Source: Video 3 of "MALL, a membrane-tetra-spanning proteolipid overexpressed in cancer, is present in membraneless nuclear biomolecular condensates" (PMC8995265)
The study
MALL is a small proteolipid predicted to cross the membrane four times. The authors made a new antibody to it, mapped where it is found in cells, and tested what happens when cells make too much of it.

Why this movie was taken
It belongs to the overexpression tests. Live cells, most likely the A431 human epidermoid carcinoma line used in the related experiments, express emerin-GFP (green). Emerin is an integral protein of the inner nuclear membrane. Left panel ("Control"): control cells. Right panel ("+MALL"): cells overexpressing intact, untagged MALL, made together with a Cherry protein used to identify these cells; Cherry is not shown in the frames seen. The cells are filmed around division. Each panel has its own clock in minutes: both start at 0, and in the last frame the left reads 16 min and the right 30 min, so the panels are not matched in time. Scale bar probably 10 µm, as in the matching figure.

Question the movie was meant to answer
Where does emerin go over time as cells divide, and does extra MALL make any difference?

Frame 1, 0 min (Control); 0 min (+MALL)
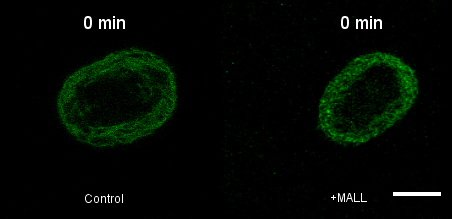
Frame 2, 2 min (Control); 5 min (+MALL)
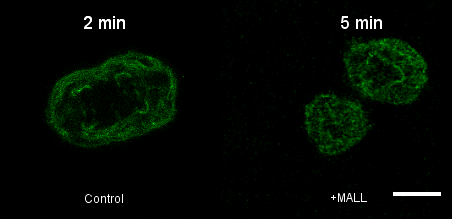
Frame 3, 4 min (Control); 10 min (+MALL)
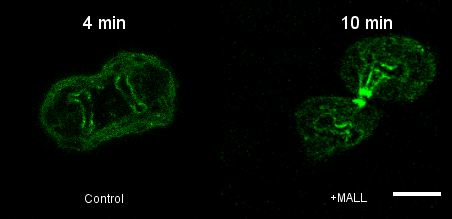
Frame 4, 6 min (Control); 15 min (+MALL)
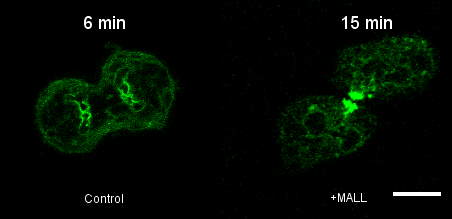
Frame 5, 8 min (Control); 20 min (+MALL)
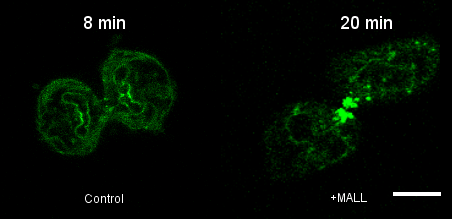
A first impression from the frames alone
Emerin recruitment lags furrowing in the +MALL cell when cleavage serves as the internal clock. Frames: in the control, emerin lines both faces of the chromosome masses (frame 3) and forms bright core-like knots (frame 4) while the waist is still broad. In the +MALL cell the daughters already look separate in frame 2 with only a thin broken contour in one of them, and bright core-like arcs appear in frame 3, after cleavage. The order of the two events therefore looks reversed. Inference: MALL may slow emerin release from ER or its capture by chromatin, or it may speed furrowing. This comparison avoids the unmatched clocks, but frame 2 could be in a plane that misses the chromatin.

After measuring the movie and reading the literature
Late emerin capture after cleavage not established
In the single filmed cell making extra MALL, the brightest emerin patches on the chromosomes first appear after the cell has pinched in two, but the paper's own figure shows weaker emerin already outlining the chromosomes in both daughters at that stage, so a real delay is not shown.

Only one dividing cell per condition was filmed with emerin, with no z-stack and no chromosome channel. The tests the claim needs, many cells aligned to anaphase onset in 3D, cannot be run here.

As a cell leaves mitosis, emerin moves from the ER to the chromosome edge and then into a dense core (order described in living human cells, PMC11926407). The first reader used the furrow as a clock and proposed late emerin, or early furrowing, with excess MALL.

The order in the frames is partly as described. In the control (1 of 1), emerin lines both chromosome masses at 4 min and forms core knots 3.5-3.7 times the cell median at 6 min, with the waist at 0.61 of maximal width. In the +MALL cell (1 of 1), the waist falls from 0.90 to 0.15 in one step; there, a weak 31-px outline is found in one daughter of two. Bright arcs come in the next frame. The detector works on the control.

That chromatin is then nearly free of emerin is contradicted by the paper. The 5 min panel of Fig. 6E, apparently the same pair in another section, shows emerin around chromatin in both daughters and a narrow neck. Movie frame 2 lacks that neck. I infer a different plane; the enlarging profiles fit this but also fit spreading.

Two findings go against dismissing it fully. The bright core is missing in both 5 min sections, and the neck is narrow in both, so focal plane does not explain the fast furrow.

The clock is poor. The control was sampled every 2 min, the +MALL cell about every 5, with labels that once run backwards, and movie frame 1 (0 min) resembles the figure's 2 min panel. In minutes, lining is present by 4 versus 5, and core at 6 versus somewhere between 5 and 10. The larger difference is this cell's fast furrow, which one cell cannot attribute to MALL.

Video 4 shows BAF, the protein that recruits emerin. Its control cell, at 5 min sampling, goes from no chromatin BAF with a wide waist to intense BAF in deeply divided daughters; its +MALL cell has BAF on chromatin while the waist is 0.6-0.8. That is the opposite order, in one cell each, with another protein and blurrier images.

The authors report bridge retention and reduced envelope emerin, not event order. True delays of the fly emerin are known from phosphatase inhibition (PMC10353892). I judge the lag most likely a product of sampling, section and variation between two cells; a late core after MALL excess remains possible at about 12%.

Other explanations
1. MALL itself speeds furrowing (about 6%). For: un-indented to nearly closed in one step of 3-5 min, versus about 8 min from a similar ratio in the control (2 to 10 min), and narrow in both sections. Against: n = 1; unreliable clock; no anaphase marker; in Video 4 the +MALL cell still has a ratio of about 0.6-0.7 at its 5 min. 
2. MALL delays emerin capture or release from the ER (about 8%). For: no bright core in 2 of 2 sections; weak outline; the paper reports less envelope emerin and BAF in bridges. Against: emerin outlines chromatin in 2 of 2 daughters in the figure; BAF, which recruits emerin, is on chromatin in the 1 +MALL cell of Video 4 while the waist is open (ratio 0.6-0.8). 
3. Emerin trapped in the bridge starves the core (about 6%). For: saturated bridge from frame 3 (79-156 saturated px in the panel). Against: no bright bridge mass in frame 2 or the 5 min panel, when the core is already missing. 
Display: panels differ in grain and background (0.08 versus about 1) and Fig. 6E scale bars differ, so only ratios were compared.

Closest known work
PMC8995265 (source, opened): same series; reports bridge retention, not order. Nearest for normal order: PMC11926407 (opened, passages): in living human cells emerin reaches peripheral chromatin after anaphase onset, then the core; the outline-then-core order here is the same; no MALL, no furrow clock. Nearest for a true delay: PMC10353892 (opened, passages): fly emerin (otefin) and BAF recruited late when PP2A-B55 is inhibited, and phosphomimetic otefin late relative to BAF; quantified, different organism and cause. PMC6468536 (opened, passages): emerin on core regions, spindle microtubules and midbody in normal mitosis. PMC11446916 (opened, passages): emerin on chromatin bridges and drained from the envelope. PMC10668030, PMC7438335: search abstracts only. Left as new: only an unproven order difference in one MALL cell; no paper found on it.

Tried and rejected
Bright-pixel count in an eroded mask: control cortical ER passes it (23% of signal in frame 1), replaced by interior ridges. Upper +MALL frame 3 ridge length contains bridge filaments, not used as a core amount. Control waists after frame 6 rise because touching daughters merge in the mask, so only frames 1-6 used. Duplicate frames as the reason for repeated labels: rejected. First segmentation failed. Video 4 control frame 6: waist of 0 depends on a threshold raised by bright chromatin; at fixed threshold 20 it is one object, hence 'deeply divided', not 'separate'. Area growth as proof of a plane shift: downgraded, since spreading also fits.

